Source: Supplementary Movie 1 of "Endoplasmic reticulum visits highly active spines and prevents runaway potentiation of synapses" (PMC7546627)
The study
The authors image ER in dendritic spines of CA1 pyramidal neurons in organotypic slice cultures of rat hippocampus, and test how spine ER relates to synaptic activity and synaptic plasticity.

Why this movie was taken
It is part of the basic description of ER in an otherwise unmanipulated dendritic branch (no drug or dominant-negative construct is mentioned). The neuron expresses ER-EGFP (green), which marks the ER lumen, and tdimer2 (red), which fills the cytoplasm and shows the outline of dendrite and spines. Upper panel: ER-EGFP alone. Lower panel: the same branch with both channels merged, so overlap looks yellow. The vertical structure with dim ER signal is an axon. Each image is a maximum intensity projection of a two-photon z-stack, taken every 10 min; the printed clock runs from 0 to 300 min. Slices were imaged at 37 °C. Scale bar 2 µm.

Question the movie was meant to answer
Where is ER found along the dendrite and in its spines, and does its distribution change over 5 h?

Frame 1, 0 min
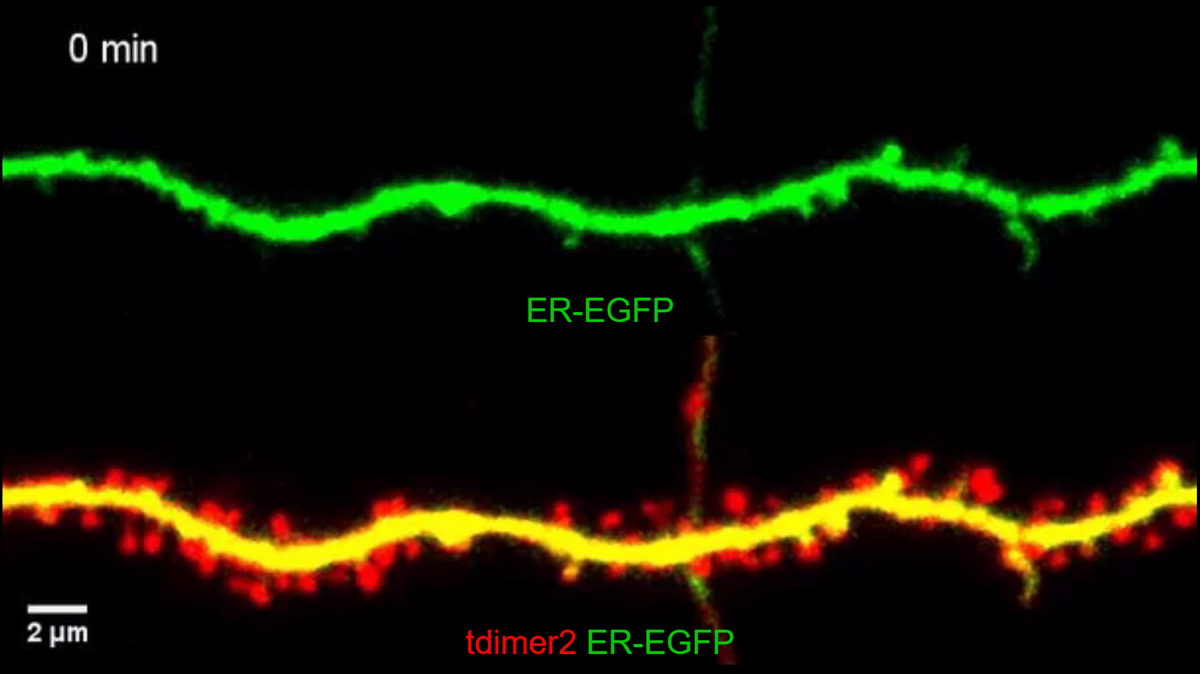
This CA1 pyramidal dendrite carries one continuous ER through its shaft and dozens of spines along its sides, most of which probably receive an excitatory synapse. ER is a single membrane network that stores and releases calcium and makes lipids and membrane proteins. Work in other neurons shows it can be pulled into a spine along actin by myosin Va, or extend by growth of a tubule, and that in some mature spines it stacks into a spine apparatus. A spine with ER can therefore draw on local calcium stores that a neighbour without it lacks.

At the start, ER-EGFP fills the shaft without an obvious break, though the signal is too bright and blurred to resolve single tubules or cisternae. Most spine heads contain tdimer2 but no detectable ER, including one of the largest, beside which a faint ER strand leaves the shaft. A minority do hold ER: a few short protrusions are filled brightly, and a long, thin, curved protrusion carries a dimmer strand along most of its length. The crossing axon has a thin, sparse ER. So spine ER is selective, and large size alone does not guarantee it. One time point cannot say whether these spines keep their ER or are only being visited; imaging every 10 min for 5 h tests that.

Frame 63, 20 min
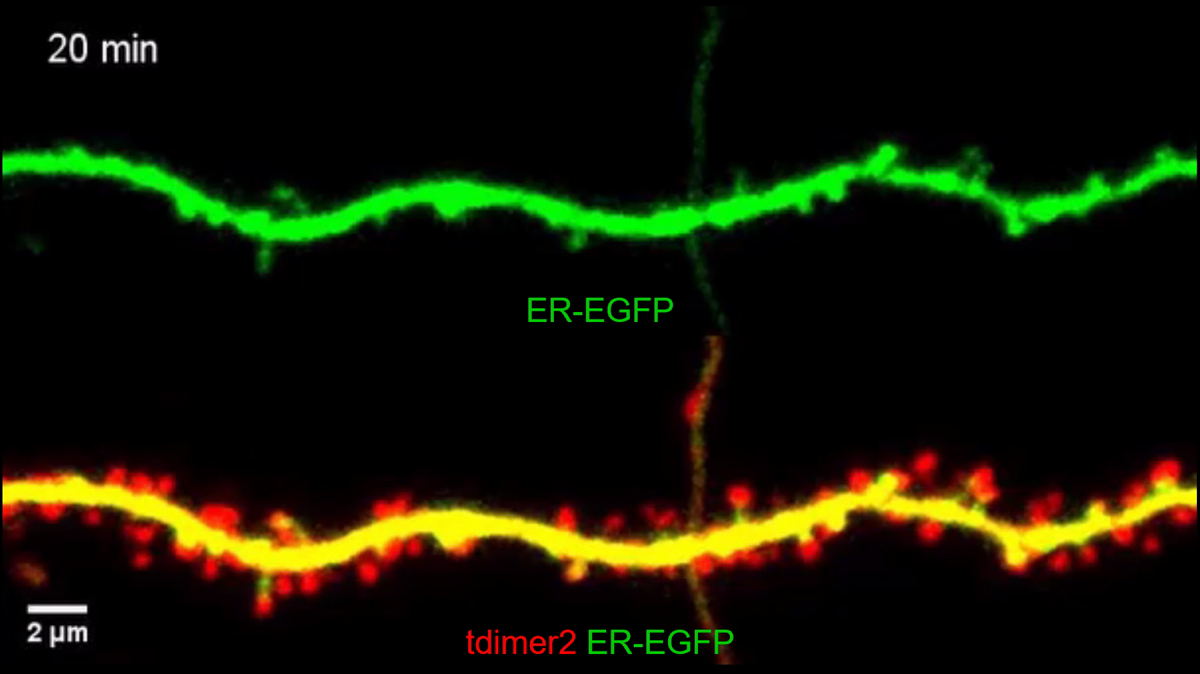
The ER is entering and leaving individual spines within 10 to 20 min, while the shaft network stays continuous. At the first bend, a spine that lacked ER at the start has some by 10 min and holds a distinct strand by 20 min, reaching toward its tdimer2-filled head. A spine on the opposite side gains ER only by 20 min. Nearby, another spine contains ER at 10 min but not at 20 min, so that visit was brief. The tdimer2 heads remain, so ER moves without the spine forming or disappearing, probably by myosin Va pulling on a tubule, though the motor is not visible here. ER now also seems to reach the large spine that had only a strand beside it.

The long, curved protrusion behaves differently: ER and tdimer2 disappear together between 10 and 20 min, leaving an ER-filled stub. It probably retracted, as filopodia do. Some short protrusions keep their ER throughout, suggesting that stable and transient occupancy coexist.

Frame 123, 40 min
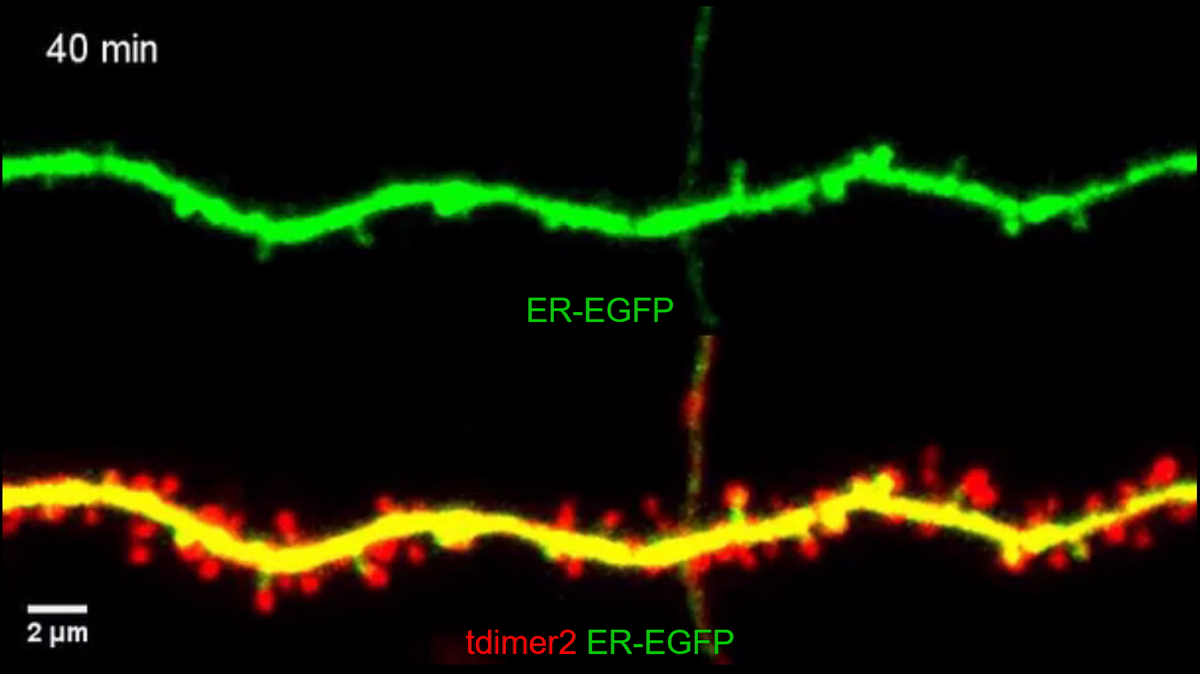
The ER keeps exchanging between spines: some visits end as others begin, so the set of occupied spines turns over while the shaft network persists. The large spine loses the ER that had reached its head, leaving only a thin strand near its base by 30 min, although the tdimer2-filled head stays large. At the first bend, one spine loses its ER by 30 min and the ER in the long spine opposite shortens toward the shaft. At the far end, a spine that ER filled at the start is empty by 30 min with its head intact. Meanwhile ER returns to a spine just past the last bend that held it at 10 min but not at 20, and stays through 40 min, so one spine can be visited more than once. Near the axon crossing, a short ER stub lengthens over 20 min until it reaches the spine head.

Stepwise extension fits a tubule being pulled or growing from the shaft; retraction probably follows when its anchoring or pulling force is lost. Neighbouring spines change independently, which suggests local control, perhaps by synaptic activity, which is not measured here. The short, bright protrusions at the second bend, at the last bend and between the axon and the last bend remain filled.

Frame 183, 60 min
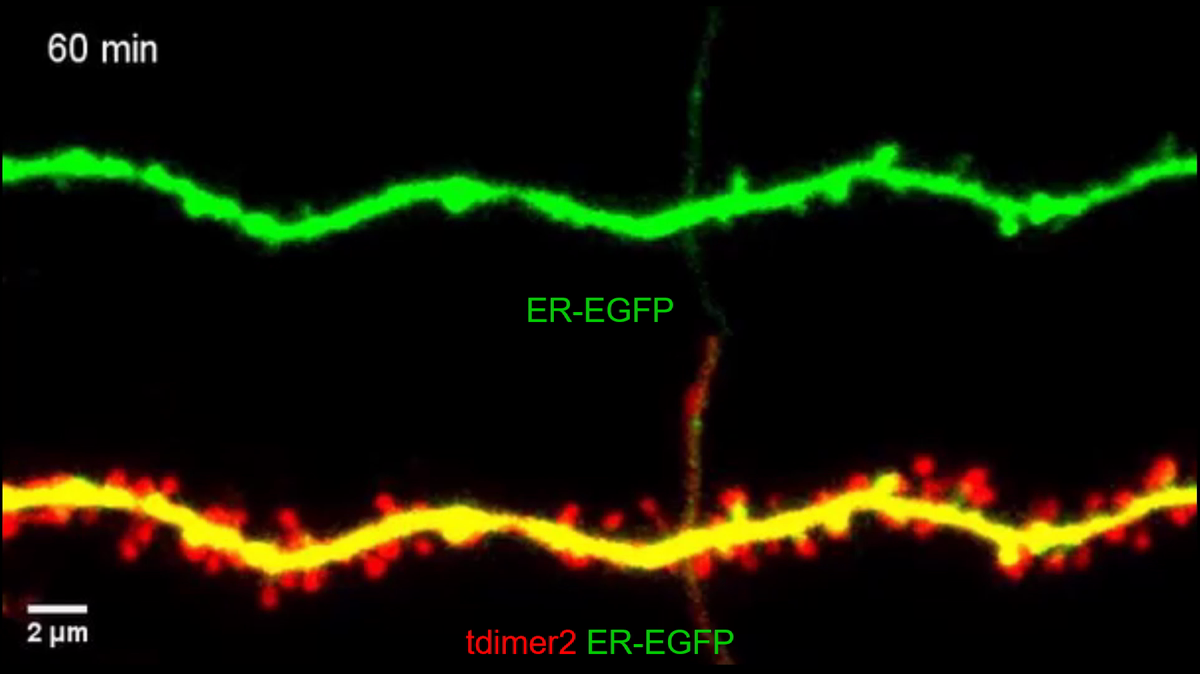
Over these 20 min the ER withdraws from several spines faster than it enters new ones, so occupancy falls locally while the shaft network stays intact. At the first bend, the strand that had reached into a spine by 20 min is only a stub at 50 min and gone at 60 min; a spine just beyond it has also lost its ER. Both keep their tdimer2-filled heads, so the ER left without the spines collapsing. The ER in the spine just past the last bend fades too, ending a visit of roughly 20 to 30 min.

Near the axon crossing, the extended ER persists at 50 min, then partly shortens. A spine farther along, on the opposite side, has a short ER stub that pushes toward its head at 50 min and falls back by 60 min. By 60 min ER also returns to the far-end spine it had left by 30 min, a second visit to the same spine. The large spine still has only its basal strand.

The remaining short, bright protrusions stay filled, perhaps because their ER is better anchored. Elsewhere, loss of motor pull or anchoring probably lets tubules retract.

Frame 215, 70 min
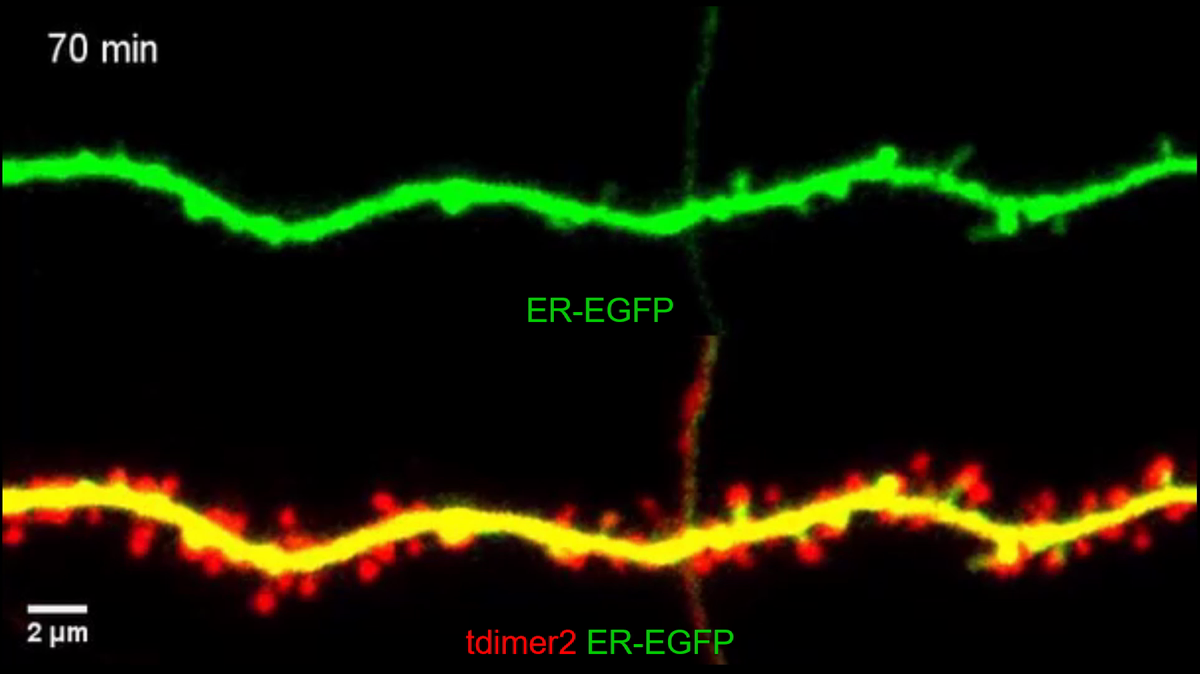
The balance now swings back toward extension: within 10 min the ER pushes into several spines while the first bend stays empty. Just before the axon crossing, a tdimer2-filled spine that lacked ER at 60 min now contains it. Just past the last bend, a faint stub grows into a distinct strand in a spine about 1 µm closer to the bend than the neighbour whose ER had faded, so adjacent spines gain and lose ER separately. The strand beside the large spine also extends again toward its head, and the far-end spine keeps its regained ER.

The most striking change is at the last bend, where a thin process about 1 µm long grows sideways from the bright, ER-filled protrusion, carrying ER and only weak tdimer2. Because both markers appear together, the protrusion itself probably grew, as a filopodium does, and took ER along; this differs from ER entering an existing spine. Actin growth with ER attached or pulled behind could explain it.

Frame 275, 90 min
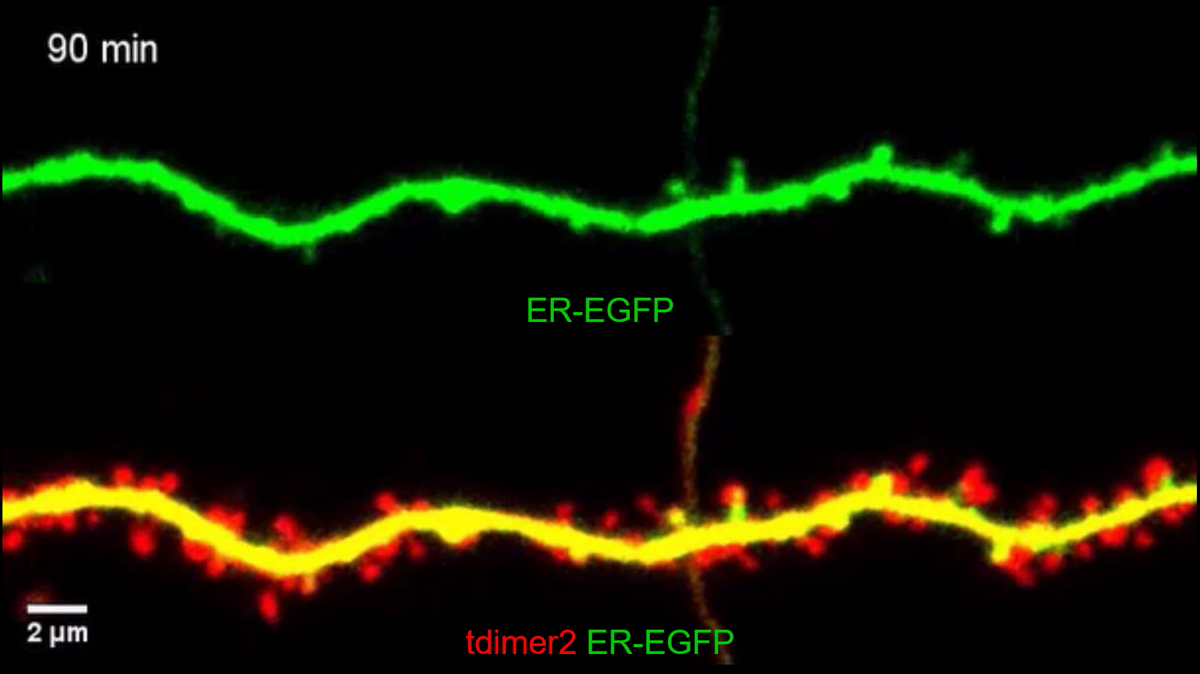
The ER keeps changing spines, and most of the visits seen at 70 min end within 10 to 20 min while new ones begin elsewhere. The sideways process at the last bend is gone by 80 min, its ER and weak tdimer2 lost together, which supports a short-lived filopodium that carried ER along. The bright protrusion it grew from stays filled. ER also leaves the spine just past this bend, and the strand beside the large spine shortens and fades, although both tdimer2 heads remain.

Before the axon crossing, one spine loses its ER by 80 min just as ER fills another on the opposite side of the shaft, but that visit has largely receded by 90 min. By then ER fills a short protrusion beside the axon, extends farther into the spine just past it, and enters a spine at the first bend, where occupancy had been lost. Asynchronous gain and loss in neighbours again suggests local capture and release of tubules rather than a branch-wide change in the ER.

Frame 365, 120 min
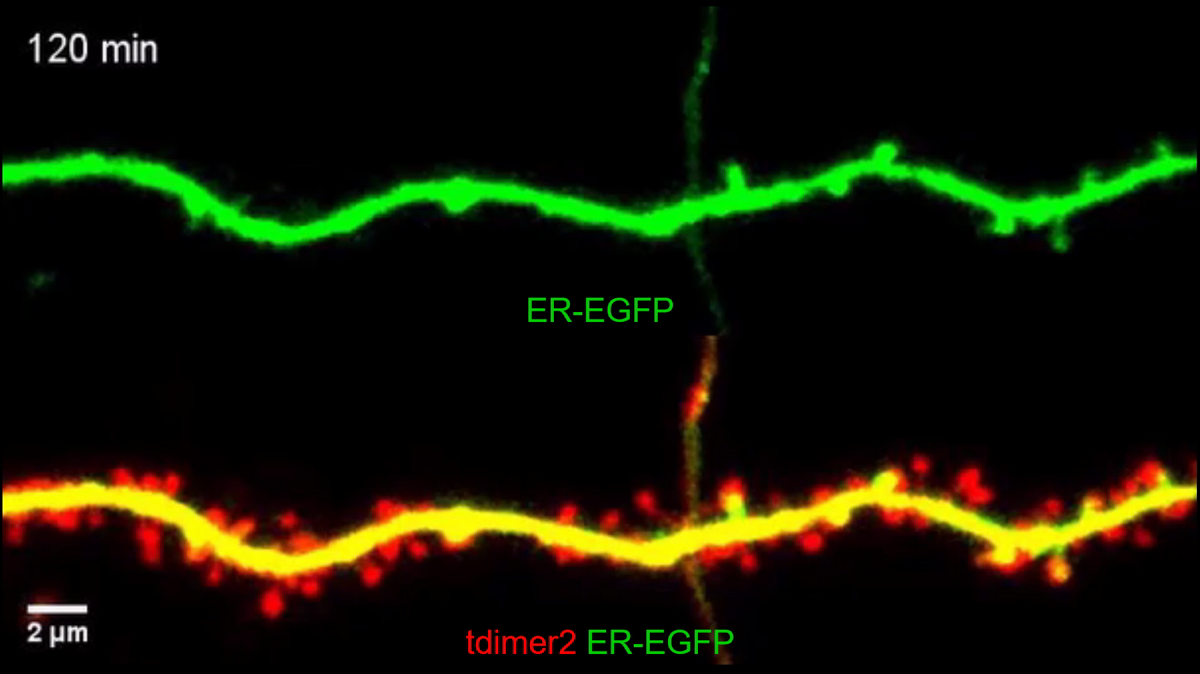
The ER keeps sampling spines, and one persistently occupied spine shows that its ER can shorten and regrow without fully leaving. Just past the axon crossing, ER drops back from the tdimer2-filled head to a basal stub at 100 min, lengthens by 110 min and reaches the head again at 120 min. A retained stub probably makes re-entry easier, since a motor or growing tip need only extend an existing tubule.

Other visits are brief. By 100 min ER has left the protrusion beside the axon and the first-bend spine; a spine between the second bend and the axon has distinct ER only at 110 min. The large spine's basal strand, present at every time point until now, is lost by 120 min while its head persists, so even a strand kept for nearly 2 h can withdraw. Beyond the last bend, ER occupies one spine at 100 min and leaves it by 110 min; by 120 min it instead fills the head of the neighbour about 1 µm closer to the bend. ER also appears in a spine opposite this pair and in another before the first bend. The bright, short protrusions stay filled.

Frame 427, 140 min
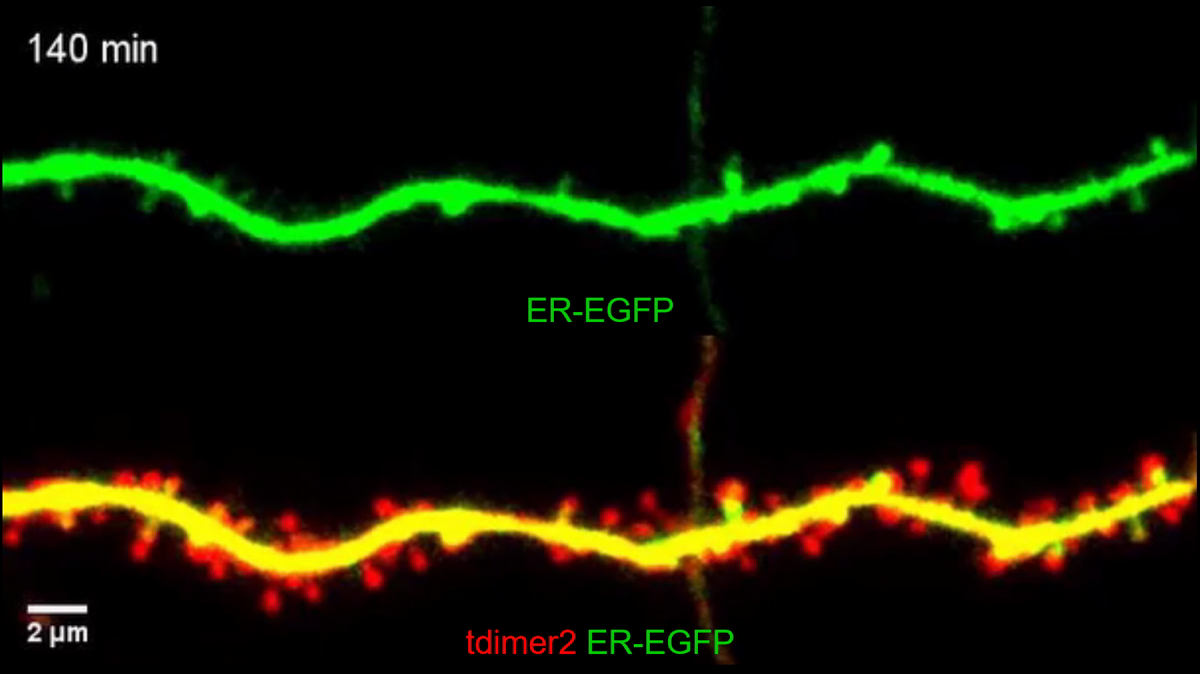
The ER pulls back from spines at one end of the branch, then enters a new set elsewhere. By 130 min it has left one of the two facing spines just beyond the last bend; in the other it has dropped from the head to a basal stub, which is still there at 140 min under the tdimer2-filled head, so the ER retracted while the spine remained.

By 140 min fresh strands enter several spines before the first bend, one between the second bend and the axon, and one near the far end, opposite a spine whose ER is already distinct at 130 min. Such separate sites fit independent capture of tubules, probably along spine actin. The spine just past the axon and the short, bright protrusions keep their ER.

At 130 min a faint process about 2 µm long, with tdimer2 but no detectable ER, appears to extend from a spine head between the axon and the last bend; it is gone by 140 min. It was probably a filopodium from the spine head, suggesting that brief outgrowth need not carry ER, although its thinness could hide a weak signal.

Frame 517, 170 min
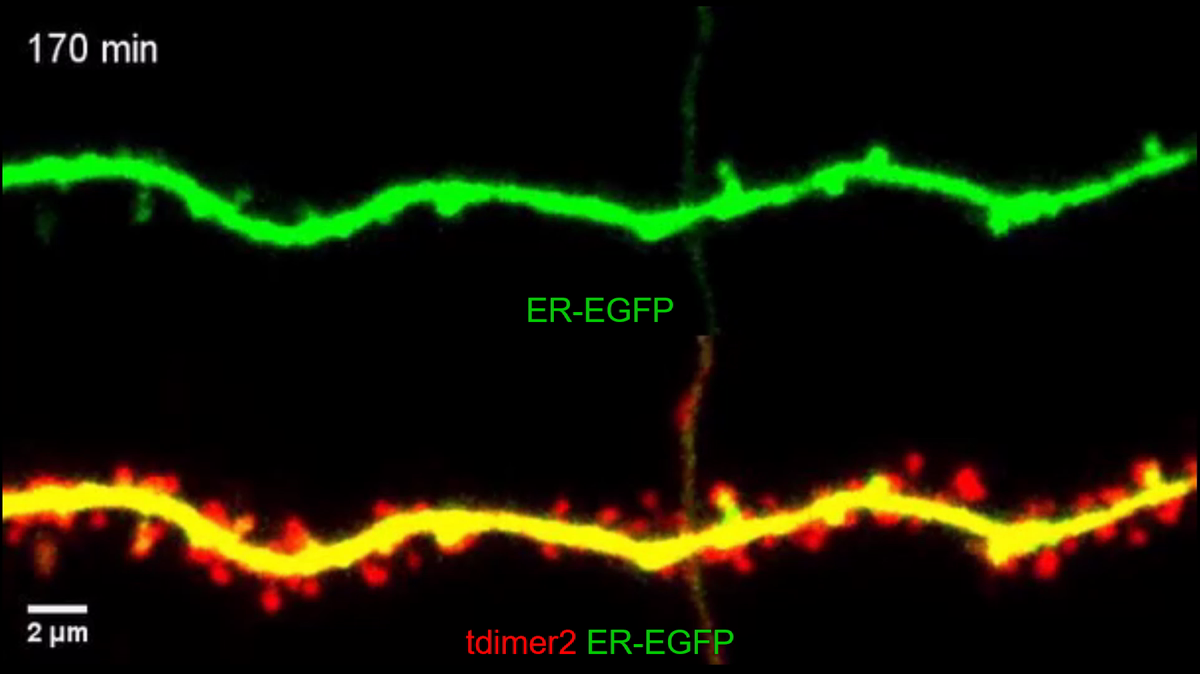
The ER clears from most of the spines it had recently entered, then re-enters a few, so occupancy dips and partly recovers while the shaft network stays continuous. By 150 min ER has left the spine between the second bend and the axon and the far-end spine opposite the one that stays filled. The basal stub beyond the last bend is also lost by 170 min, although its tdimer2 head remains. A spine at the first bend holds ER only at 150 min. By 170 min distinct strands occupy a spine before this bend and another on its approach.

The spine just past the axon repeats its earlier cycle: ER retreats to the neck at 150 to 160 min, then reaches the head again by 170 min. This supports a retained tubule that is intermittently pulled or grows outward, rather than fresh invasion each time.

Near the start of the branch, a faint patch with both markers is back at 170 min without a visible link to the shaft. Similar patches have come and gone there since 10 min, some near the shaft and some almost 4 µm away, so a mobile neighbouring process is more likely than a spine of this branch. The short, bright protrusions remain filled, and the large spine still lacks detectable ER in its head.

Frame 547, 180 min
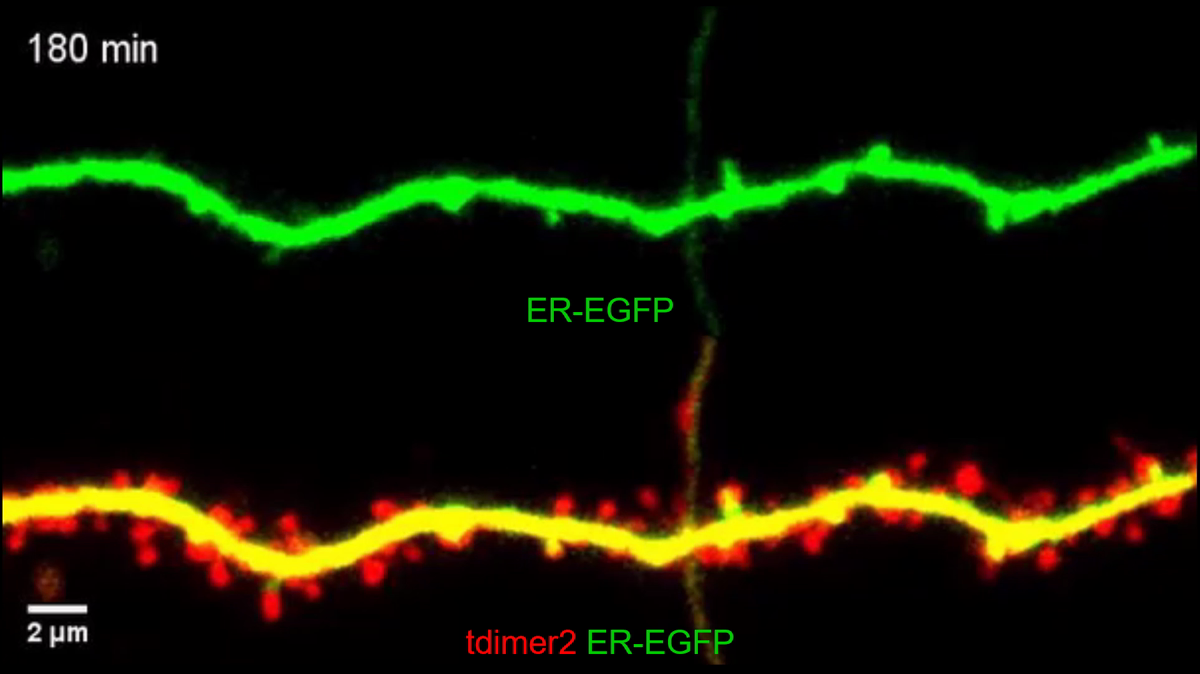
The ER swaps one set of spines for another within 10 min, while the shaft network stays continuous. It leaves the spine before the first bend and the one on its approach, although their tdimer2-filled heads remain. A short ER stub now enters the neck of a spine at the first bend without filling its head, and ER reappears in a spine between the second bend and the axon, probably one visited before. Loss and gain so close together again point to local control of tubule capture or pulling.

At the far end, a faint tdimer2 process about 1 µm long extends from beside the ER-containing spine but carries no detectable ER. It is probably another filopodium, and it supports the idea that outgrowth can proceed without ER. The spine's own ER persists, as does that just past the axon.

The isolated patch holding both markers is now dimmer and about 0.7 µm farther from the shaft, still without a visible link, as expected if it belongs to a moving neighbouring process.

